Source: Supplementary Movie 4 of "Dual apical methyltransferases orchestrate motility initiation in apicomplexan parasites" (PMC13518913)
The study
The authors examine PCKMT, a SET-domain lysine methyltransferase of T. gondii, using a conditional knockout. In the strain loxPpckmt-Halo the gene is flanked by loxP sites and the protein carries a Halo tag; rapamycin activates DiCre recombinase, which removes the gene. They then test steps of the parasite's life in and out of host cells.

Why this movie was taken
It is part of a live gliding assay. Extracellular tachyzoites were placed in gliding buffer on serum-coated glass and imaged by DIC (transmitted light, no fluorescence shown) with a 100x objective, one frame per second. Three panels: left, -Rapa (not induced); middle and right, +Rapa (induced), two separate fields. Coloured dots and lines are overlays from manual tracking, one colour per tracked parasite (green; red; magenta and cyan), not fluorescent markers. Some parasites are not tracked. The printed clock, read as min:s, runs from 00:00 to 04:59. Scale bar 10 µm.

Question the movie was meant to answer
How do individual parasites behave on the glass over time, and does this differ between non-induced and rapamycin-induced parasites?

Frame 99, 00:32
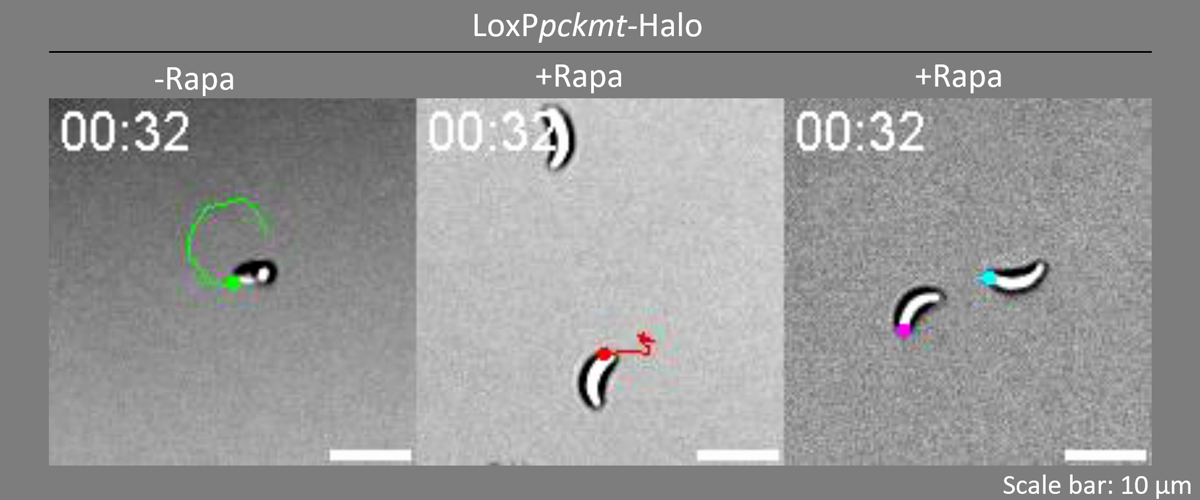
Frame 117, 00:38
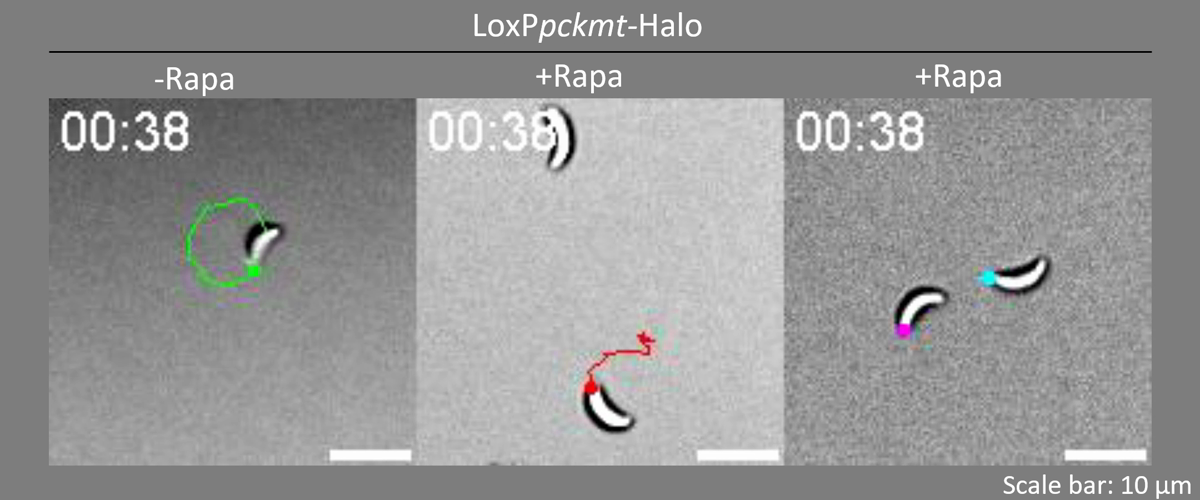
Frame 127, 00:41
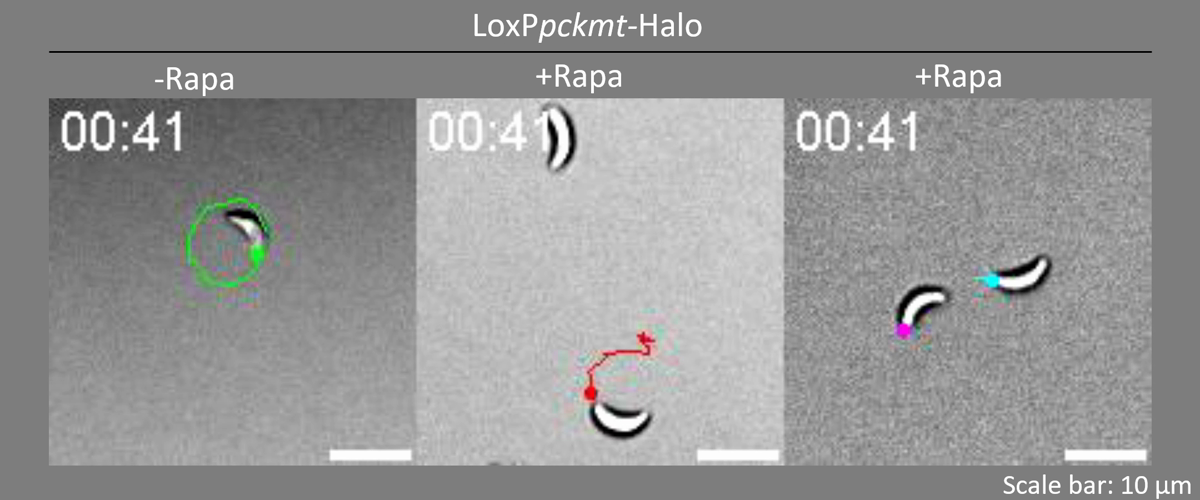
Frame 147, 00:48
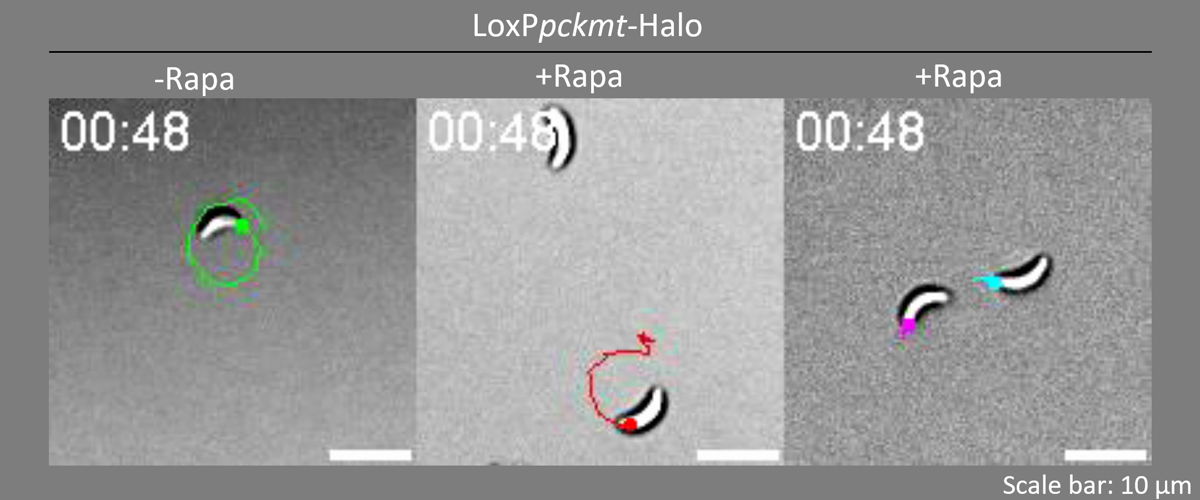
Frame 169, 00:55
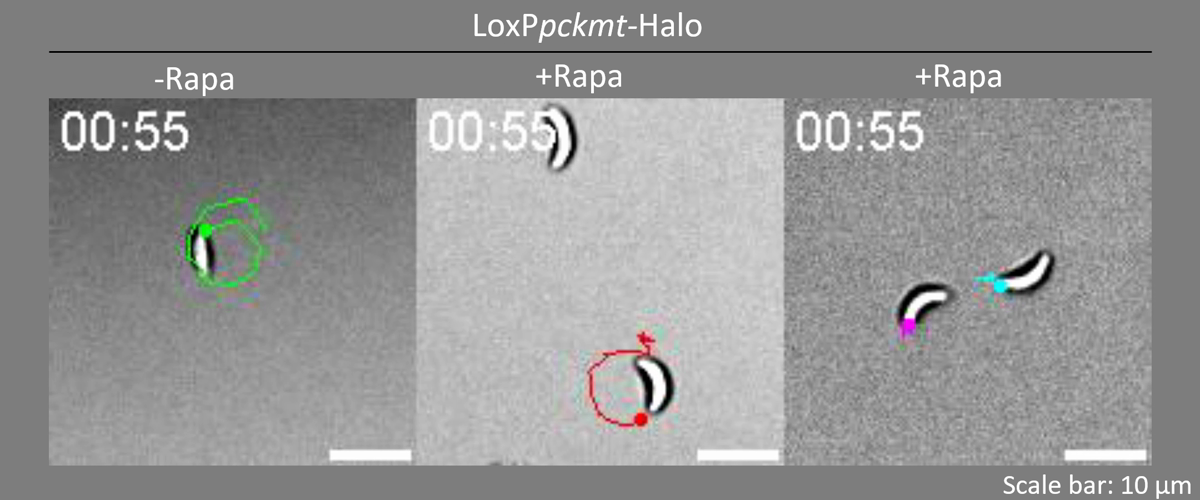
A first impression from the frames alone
Induced glider moves in bursts of similar size while its pauses become generally longer, then stops. Seen: after about 29 s with only swivelling, this cell slides in bursts, several of about 3-5 µm and 40-70° of turn (00:43-00:46, 01:23-01:28, 02:06-02:10, 02:28-02:31), with some smaller steps. Halts last only seconds before 00:59, then about 24 s, 35 s and 16 s, and finally nearly 150 s with no restart. The late bursts look about as large as the early ones. Inference: the limiting step is probably starting or renewing traction, not motor strength. A burst of about half a body length could be the rearward run of one adhesin batch from apex to posterior, with the next batch or activation pulse delayed. Alternatives are a partly activated cell running down, ordinary pausing, or a cell that kept PCKMT.

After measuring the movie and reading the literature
One PCKMT-induced parasite glides in rare bursts
One of four rapamycin-treated Toxoplasma parasites in view slid in short bursts, about as fast as two of three control parasites but slower than the third, stood still about 88% of the time and finally stopped; whether losing PCKMT caused this was not tested.

What cannot be tested comes first. The movie has no Halo signal, no actin or calcium reporter, and one induced glider. It cannot show that PCKMT loss causes the pattern, or how.

What is seen is one of four +Rapa cells. After 29 s of swivelling it slides round a circle in runs separated by stops, and from about 2:31 it stays put. With duplicate frames removed and the body segmented, since the red dot lags, every burst the first reader named is present.

Two parts of the description do not hold well. Runs are not of similar size: 1.5 to 8.1 µm, CV 0.62, and the longest was not listed. Pauses do not lengthen steadily: after a first half minute of close runs they are about 28, 37, 19 and 148 s. The trend depends on how early runs are split (p 0.003 or 0.32). Neither run size nor peak speed clearly falls, but eight runs have little power.

The controls sharpen one point and weaken another. The glider moves 12% of the time; the -Rapa cell 73-81%, the complemented cell 82% and the parental cell 95%. Its longest stop is about 147 s; theirs are 10, 18 and 4 s. So low time moving separates it from three of three controls. Speed does not settle the matter. In 3 s the moving glider covers 1.84-2.14 µm, like the -Rapa (2.1) and complemented (1.9) cells, but the parental cell covers 3.6. At a lower threshold the glider is somewhat slower than the -Rapa cell too. A moderate speed deficit remains possible.

The pattern does not repeat in Movie 6. The H542A cell creeps for most of the recording and speeds up late; apparent bursts in two automatic tracks were not borne out by the frames.

The paper already says that few induced parasites start and that those are slower, and plots total distance, much reduced. It checked protein loss in quantified cells. Its speed plots, Fig. 1j and 3b, could not be opened. I found no pause analysis. The nearest precedent is PMC5242020, where act1 and mlc1 knockouts move less often without loss of instantaneous speed; sporadic engagement was proposed for AKMT.

I conclude that this cell is limited mainly by starting or sustaining runs. Extension to PCKMT-depleted gliders is a guess at about even odds. Fixed adhesin-batch runs are not favoured. Run length, pause length and speed while moving from the authors' existing Halo-checked 10-minute recordings would decide it.

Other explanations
Not mutually exclusive. (1) Ordinary variation or rundown of one extracellular tachyzoite, independent of PCKMT: about 35%. For: EGTA buffer without listed stimulant, final stop, early clustering of runs, n=1. Against: none of 3 control cells stopped for more than 18 s in 5 min, though they are selected examples. (2) Cell that kept some PCKMT: about 15%. For: DIC cannot show it. Against: Methods restrict quantification to protein-negative cells by a stack after each video, but do not say this cell was among them. (3) Sticking to the glass: about 15%. For: angular jitter 8.7°/s SD while swivelling at 0-29 s, about 2°/s in long stops, so stops are firmly held. Against: it leaves three long stops and runs at its former speed. (4) Slower motor as well as fewer starts: about 30%. For: parental cell 3.59 versus 1.84-2.14 µm per 3 s. Against: -Rapa and complemented cells match. (5) Duplicate frames, drift or overlay artefact: excluded by de-duplication and two trackers.

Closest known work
Nearest: PMC5242020 (opened): act1 and mlc1 conditional knockouts have fewer moving cells and shorter displacement, mean instantaneous 3D speed unaffected, 2D circular gliding relatively normal, speed given per 'motility boost'. Same: fewer or shorter movements separated from speed. Differs: other genes, populations not one cell, no pause series in the passages read. PMC3164638 (opened): AKMT, the partner methyltransferase; proposes that without methylation motor engagement is sporadic and much rarer; no burst or pause kinetics in the passages read. PMC3954763 (opened): myoA knockouts invade stop-and-go; entry, not gliding. PMC2951370 (opened): dominant-negative FRM1/FRM2 fragments reduce sustained circular gliding; no pause kinetics read. PMC11934331 (opened): 3D motility, no pauses read. PMC12884444: abstract only. Left as new: a run/pause time course of one induced PCKMT cell.

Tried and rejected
My earlier statement that run speed is 'near normal' is narrowed: it held for the -Rapa cell, and holds for the complemented cell, but not the parental one. Overlay-dot tracks rejected for controls: the tracker was trapped by lines of the same colour. First parental tracker noisy, replaced. H542A bursts near 203, 253 and 278 s appear in two median-background tracks (the latter with a wide box, so box clipping alone is not the cause), but the frames at 198-208 s and about 274-285 s show gradual movement, and the segmentation arc gives at most 1.6 µm in 3 s; overlay-induced jumps are the likely reason. That cell does speed up: 13.7 µm in its last 49 s versus 3.8-6.4 µm per earlier 50 s, and its first 47 s were not segmented, so 'steady creep' is only approximate. Fixed-size bursts and monotonic pause growth rejected. Egress, FRAP and tomogram movies not opened: no gliding on glass.

